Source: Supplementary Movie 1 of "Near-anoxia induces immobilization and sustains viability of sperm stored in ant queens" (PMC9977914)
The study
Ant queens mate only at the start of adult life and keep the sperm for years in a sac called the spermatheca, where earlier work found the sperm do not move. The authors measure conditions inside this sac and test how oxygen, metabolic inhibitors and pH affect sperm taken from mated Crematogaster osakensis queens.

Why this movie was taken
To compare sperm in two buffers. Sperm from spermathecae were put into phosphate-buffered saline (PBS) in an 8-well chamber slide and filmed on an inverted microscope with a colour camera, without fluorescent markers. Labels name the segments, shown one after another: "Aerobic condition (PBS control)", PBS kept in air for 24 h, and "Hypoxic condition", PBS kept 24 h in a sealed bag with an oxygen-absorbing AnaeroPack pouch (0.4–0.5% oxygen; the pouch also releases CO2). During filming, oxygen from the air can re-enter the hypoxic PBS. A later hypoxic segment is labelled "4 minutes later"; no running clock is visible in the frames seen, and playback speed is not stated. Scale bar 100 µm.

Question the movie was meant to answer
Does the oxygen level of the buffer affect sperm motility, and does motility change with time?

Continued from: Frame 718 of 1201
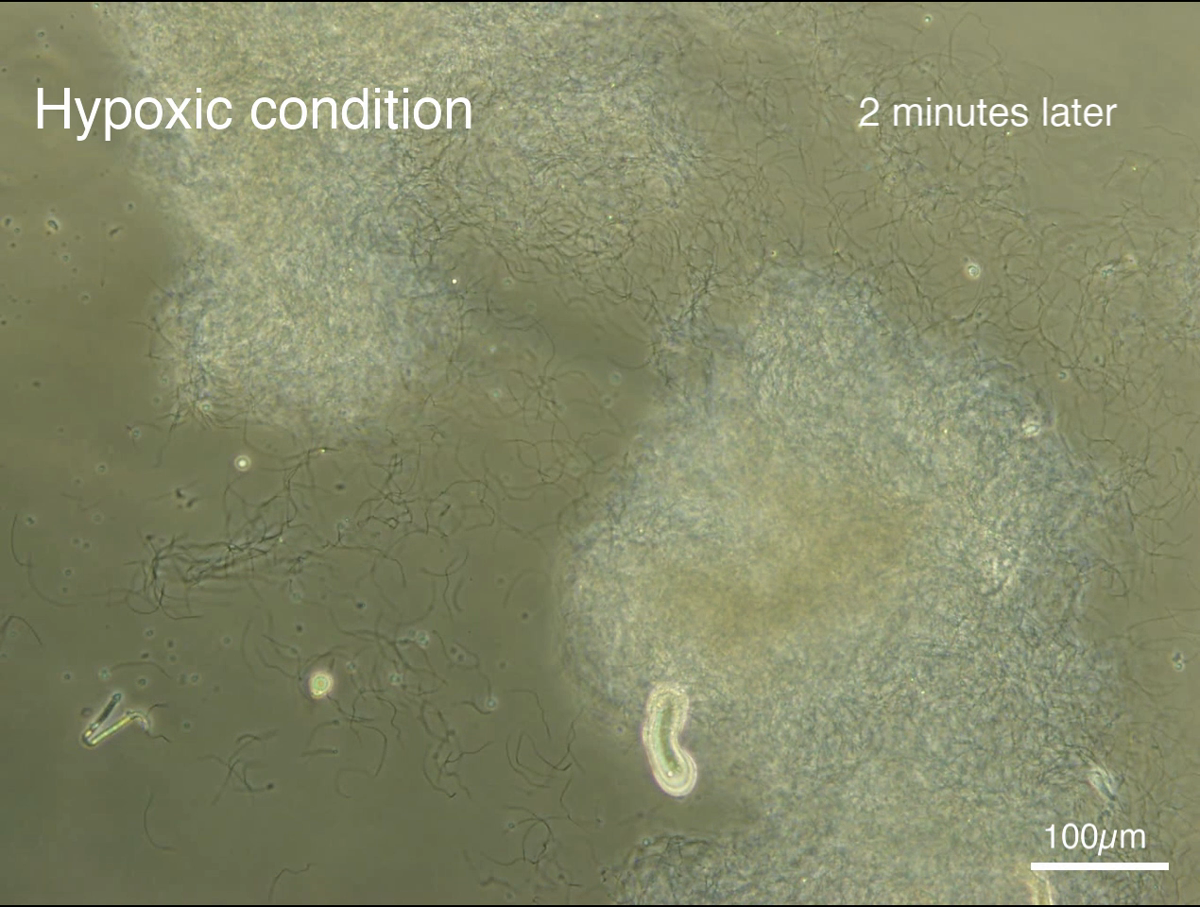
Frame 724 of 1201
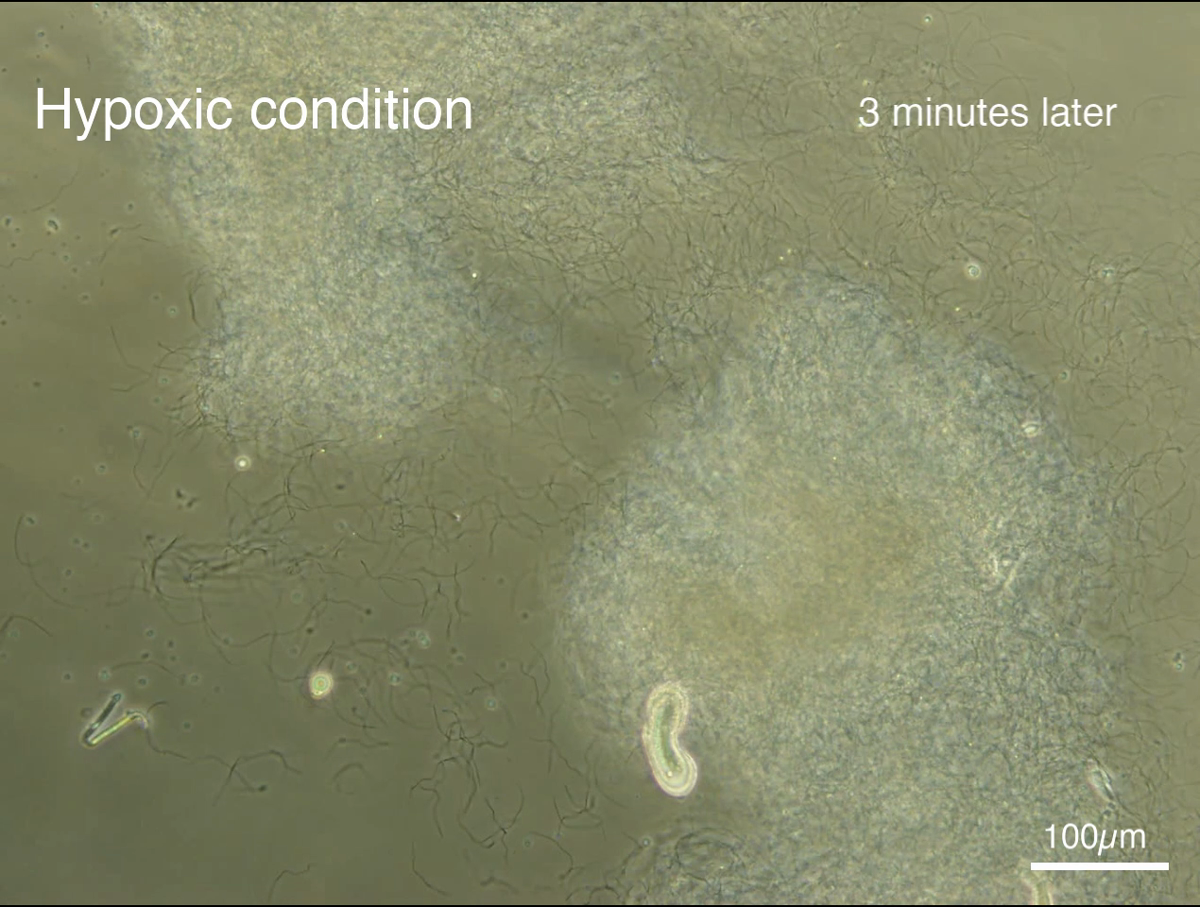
The hypoxic sperm have redistributed again across a second cut. The label now reads three minutes, so if the labels count from the first hypoxic view, about a minute separates the segments and the jump is not a burst of beating. The rounded end of the upper mass lies about 30 µm closer to the large mass. The tangle has lost much of its upper fringe, and the large mass's dense centre looks paler, as if the sperm there were less thickly stacked. The kidney-shaped body and nearby round bodies remain fixed.

Many separate flagella below the tangle also have new positions and curves, which weakens my earlier suggestion that firm adhesion or death kept them in place; some were probably moving slowly or intermittently. Re-entering oxygen could be supporting dynein through mitochondrial ATP, but settling, flow or slow relaxation of the masses could also spread them. The few frames since the cut show little further change, so faster beating is not yet demonstrated.

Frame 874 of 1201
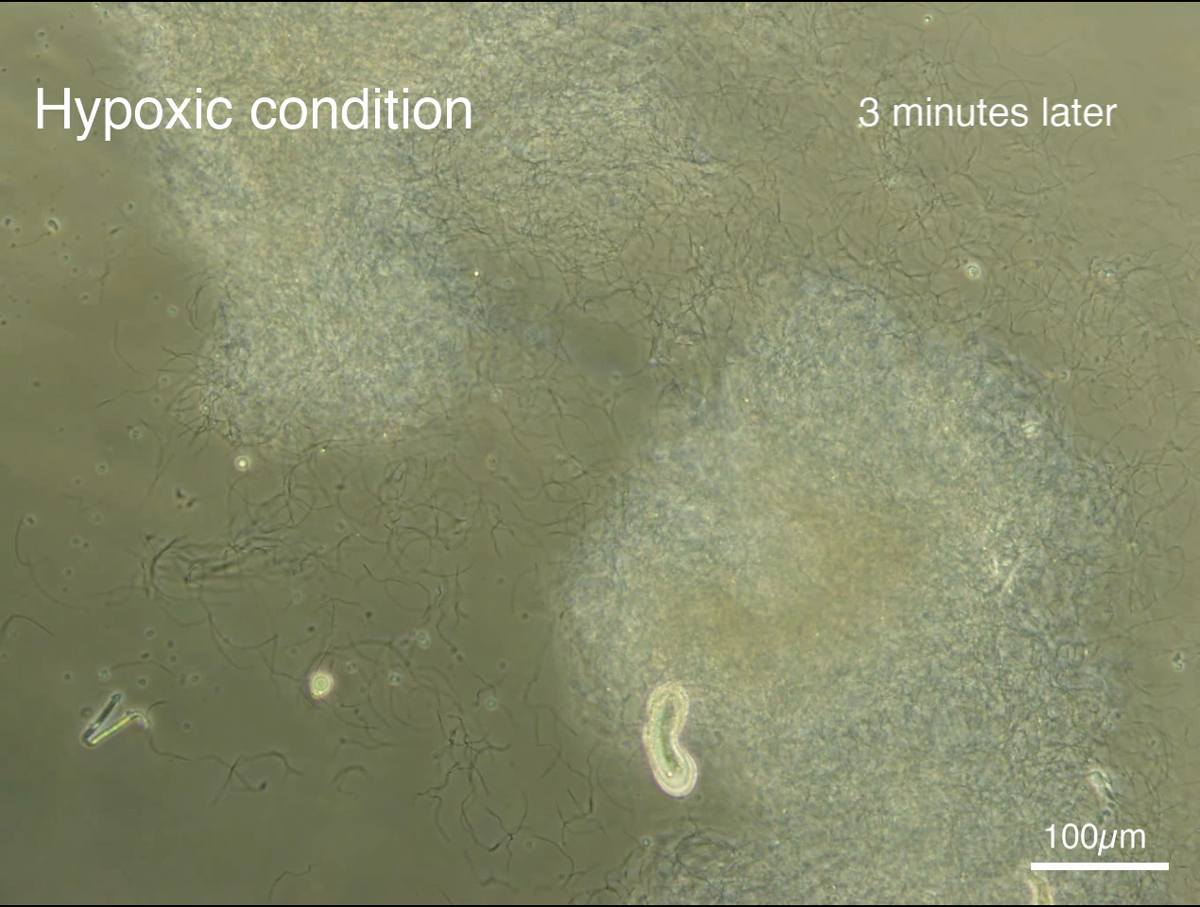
The hypoxic sperm are now moving clearly faster than in the two-minute clip, although the pace is steady within this one. The fine texture across most of the large mass, the upper mass and the patch between them changes by roughly 15% over any 15 frames, about three times the change at two minutes, while the kidney-shaped body beside the mass stays fixed and the bright debris embedded in its flank wavers without net travel. Dynein-driven bending in many entangled cells would produce this local jostling, because neighbouring sperm push in different directions and their forces largely cancel, so faster beating need not spread the mass.

Activity is uneven. The part of the large mass near the kidney-shaped body is slower than the rest, flagella below the tangle shift or curve differently by about 10 µm, and the tangle's remains and the threads near the crystal-like debris stay put. Attachment, poor energy supply or intermittent beating could each explain the quiet cells.

The step up has appeared across the cut and not during filming. Recovery over a minute or so, as oxygen returns or CO2 escapes, would look like this.

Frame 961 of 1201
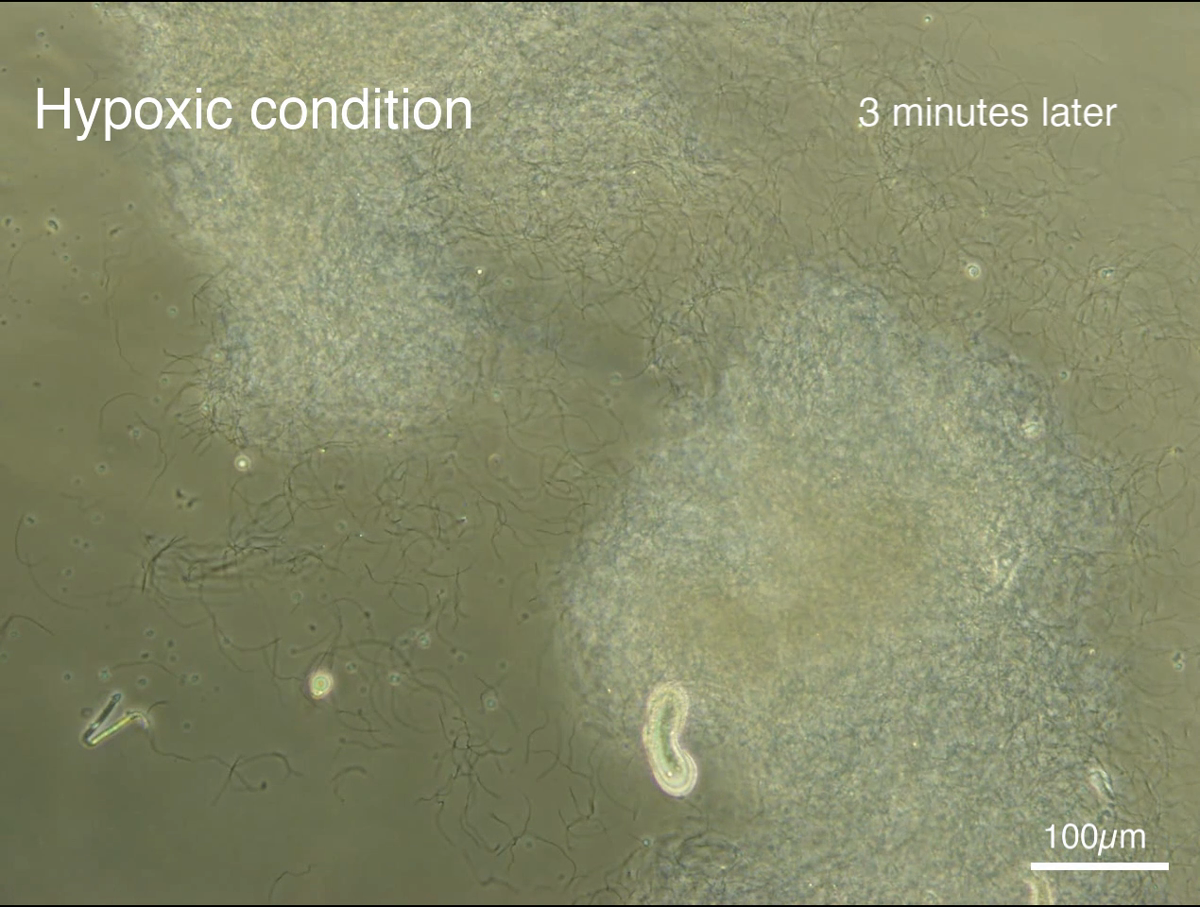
The hypoxic sperm hold the same state: those in the large mass go on jostling against one another, with no visible speeding-up, slowing or spreading. The fine texture there changes from view to view, while the dense centre, the mass outline and the kidney-shaped body stay in place, and the bright embedded debris only wavers by a few micrometres. This motion, sustained through the clip, suggests that dynein's ATP supply is keeping pace with its use, though whether respiration on re-entered oxygen or glycolysis provides it cannot be seen.

Outside the mass, a few flagella in the cluster below the tangle have changed curve, but the tangle's remains and the thread beside the crystal-like debris keep theirs. Activity thus remains uneven among cells in the same buffer, so bulk oxygen alone probably does not set which sperm move; attachment or differences in cell condition may also matter.

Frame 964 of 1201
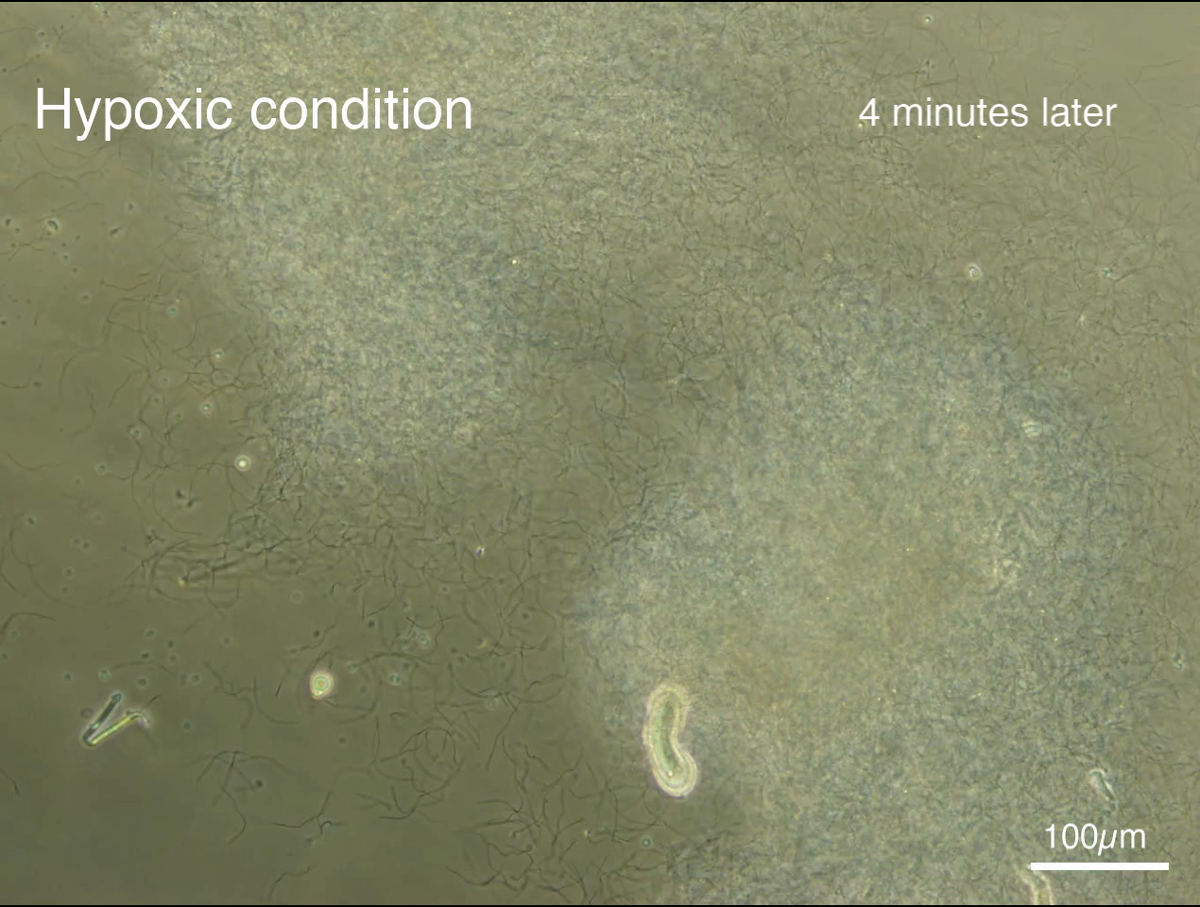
The hypoxic sperm have redistributed further across the cut to the four-minute label, again during unfilmed time. The rounded end of the upper mass lies about 30–40 µm further toward the large mass. Separate flagella now lie beside its retreating flank, and others fill much of the former gap between the masses. The large mass's dense centre is paler, so its sperm are probably less thickly stacked. The kidney-shaped body, the crystal-like debris and the round body beside the upper mass stay fixed.

The upper mass has shifted the same way at each labelled cut. Beating alone should spread entangled sperm more evenly, so buffer flow or a collective pull through shared threads probably adds to it. Such slow creep could easily be missed within one short clip. Flagella below the tangle also lie in new places and curves, so many were not permanently stuck. Returning oxygen could be powering this loosening, but the few frames since the cut cannot show faster beating.

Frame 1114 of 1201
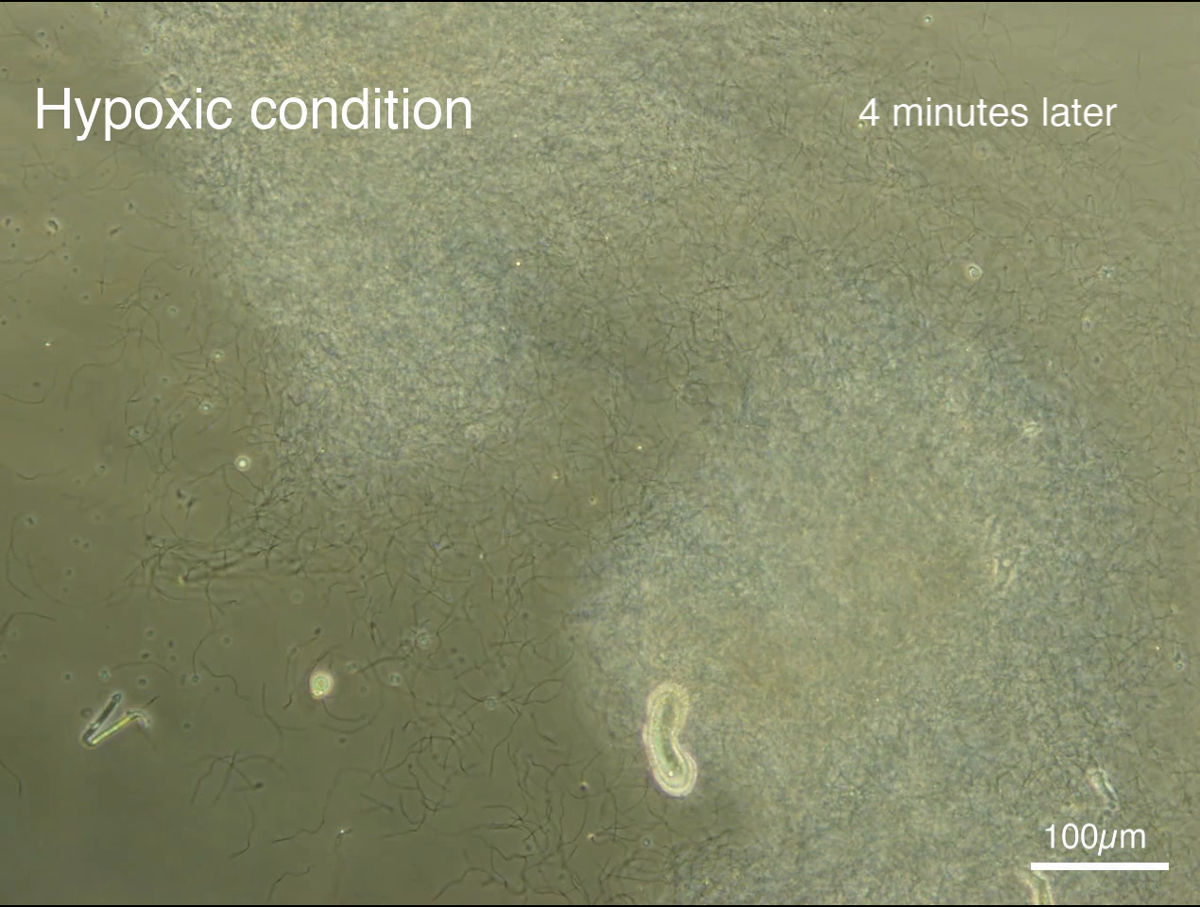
The hypoxic sperm now show their fastest movement, inside the masses and outside them, so motility has risen with time. Packed cells show it best: across the flank and top of the large mass, the upper mass and the patch between them, about 30% of the fine texture changes over any 15 frames, roughly twice the three-minute pace and more than ten times that of the large mass's flank in the first hypoxic clip. The pace now resembles that in the aerobic mass. In the open buffer, many separate flagella below the tangle can still be matched from start to end, but they bend and shift by up to about 15 µm, where in the two-minute clip many barely moved.

The round, crystal-like and kidney-shaped bodies remain fixed, and neighbouring flagella reshape differently, so a current is not the main cause. The tangle's remains barely change, and the part of the large mass near the kidney-shaped body lags, so some cells stay restrained.

The rise appears between clips, with a steady pace inside each. Returning oxygen probably restores mitochondrial ATP for dynein, but CO2 loss raising pH, or sperm packing loosening as the masses thin, could contribute. Repeated camera frames recur at nearly the same rhythm in the two-, three- and four-minute clips, so altered playback is an unlikely cause.

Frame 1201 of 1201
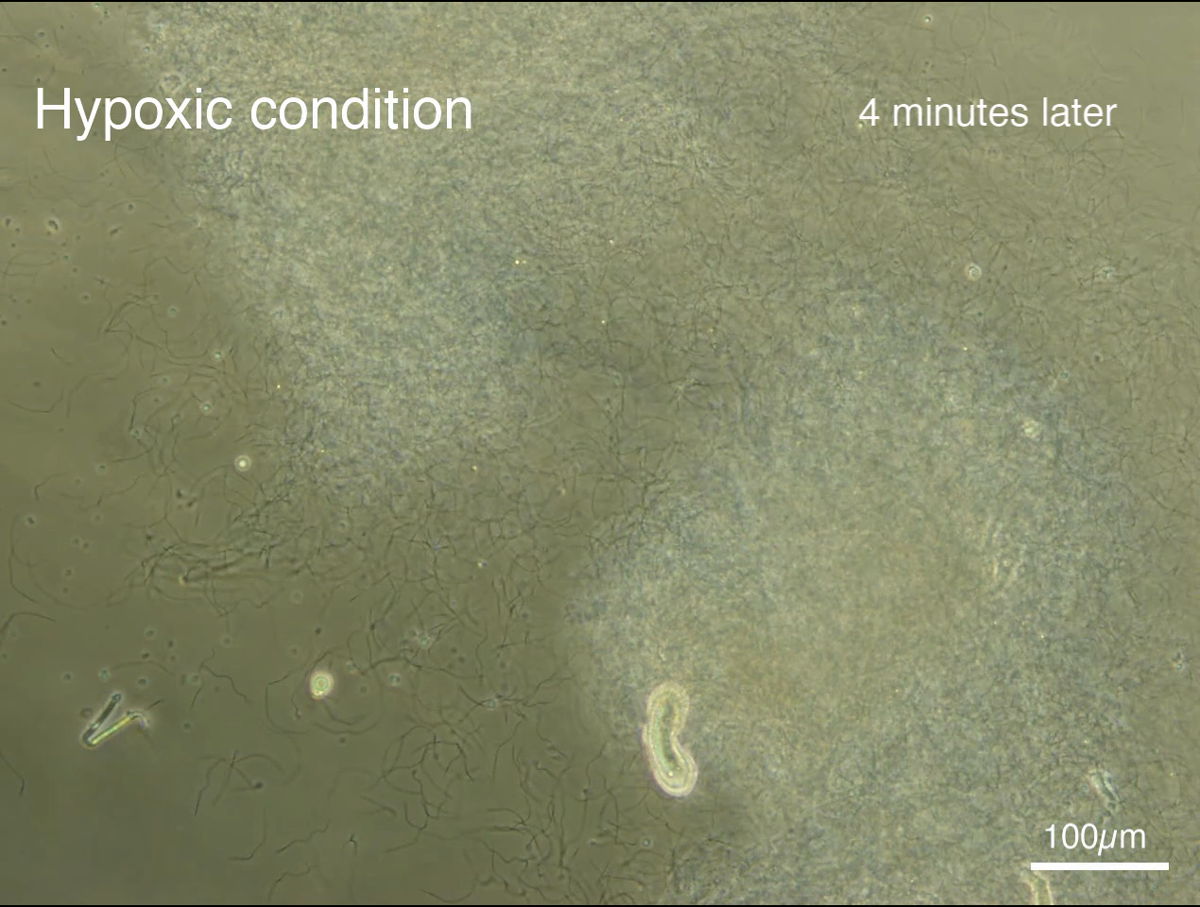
The hypoxic sperm stay active to the end, inside and outside the masses, but this last stretch adds no clear further rise in vigour. In the open buffer, separate flagella below the tangle again take new curves and positions; one now arcs around the nearby round body, and others have bent into new shapes beside the upper mass. Fixed bodies and varied reshaping still favour dynein-driven beating over flow alone. In the large mass, about a third of the flank's fine texture still changes over any 15 frames without the mass spreading, and the tangle's remains hold.

Exposure to the low-oxygen buffer therefore did not irreversibly disable these sperm. Movement in the masses and among free cells is greater than in each earlier hypoxic clip, which fits motility recovering as oxygen returns and mitochondria refuel dynein. Packed cells now rearrange at a pace like that of the aerobic mass, although thickness and packing differ, so the two cannot be ranked exactly. This segment cannot separate oxygen from CO2 loss raising pH or from gradual disentangling. Tracking beat rate in free cells while holding pH constant would test the oxygen explanation.

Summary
Sperm stored in the queen keep an intact flagellar motor while at rest. In insect sperm generally, axonemal dynein bends the flagellum using ATP from mitochondrial derivatives or glycolysis. In aerated PBS (frames 1–235), flagella along the margin of a dense mass bent out of step with one another, texture rearranged across the whole mass including its core, and the mass loosened beside its neck by frame 226. The pace was steady.

The hypoxic sample began slowly (frames 256–478): a few fringe flagella bent and the masses' texture changed only by 2–5% over 15 frames, against about 16–28% in air. The pace then rose at each cut. In the large mass's flank the change over 15 frames was about 2% at first, 5% at two minutes, 15% at three and 33% at four, when it resembled the aerobic mass. Free flagella also moved most at four minutes (frames 1114 and 1201). Meanwhile the masses loosened. Probably, returning oxygen restored mitochondrial ATP for dynein, but the movie shows only the movement, not its energy source.

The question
Yes, with limits. Motility was low in the hypoxic buffer, never fully absent, and rose with time toward the aerobic pace while air could re-enter; the rise came between clips, with nearly constant activity inside each. Low oxygen, or something that goes with it, therefore restrains these sperm reversibly.

Oxygen is not isolated by this movie. CO2 may have acidified the buffer, packing and focus differed between clips, time exposed to air before filming is unknown, playback speed is unstated, and each condition is a single sample without beat-rate measurements. Repeated camera frames recur at nearly the same rhythm from two to four minutes, so a playback change hardly explains that rise; the first clip is too still to check this way. The study's companion movies help: sperm in PBS made anoxic with sodium sulfite, which needs no CO2-releasing pouch, hardly moved, and sperm beat after aerobic PBS was added (Supplementary Movie 2), even after 2, 4 or 8 h of anoxia (Supplementary Movie 3). That favours oxygen, though sulfite could have effects of its own.

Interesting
First, the hypoxic masses decondensed: the large mass's dense centre paled until it had nearly gone and the upper mass's end moved roughly 100 µm toward it between frames 406 and 1201. Beating may loosen sperm packed for storage, or a queen secretion holding them may dissolve. I am confident of the spreading, not its cause; compare live sperm with dynein-inhibited sperm in still buffer.

Second, sperm sharing one buffer behaved unevenly: the tangle's remains hardly changed from two minutes onward while nearby free flagella rearranged, and at four minutes one side of the large mass changed about a third as fast as the opposite flank. Adhesion or entanglement is likely, but cells could differ in viability, ATP or local oxygen. Viability dye, an ATP sensor and a non-stick chamber would separate these.

Third, some sperm bent from the first hypoxic clip, perhaps on glycolysis or ATP reserves, or on oxygen that had already re-entered. Stored honeybee sperm make ATP without oxygen in a spermatheca very low in it (PMC5238380), so glycolysis is plausible in ants but untested here. My confidence is high for the slow movement, low for its fuel. Filming in a sealed chamber with an oxygen probe and constant pH, with and without glycolytic inhibitors, would test this.

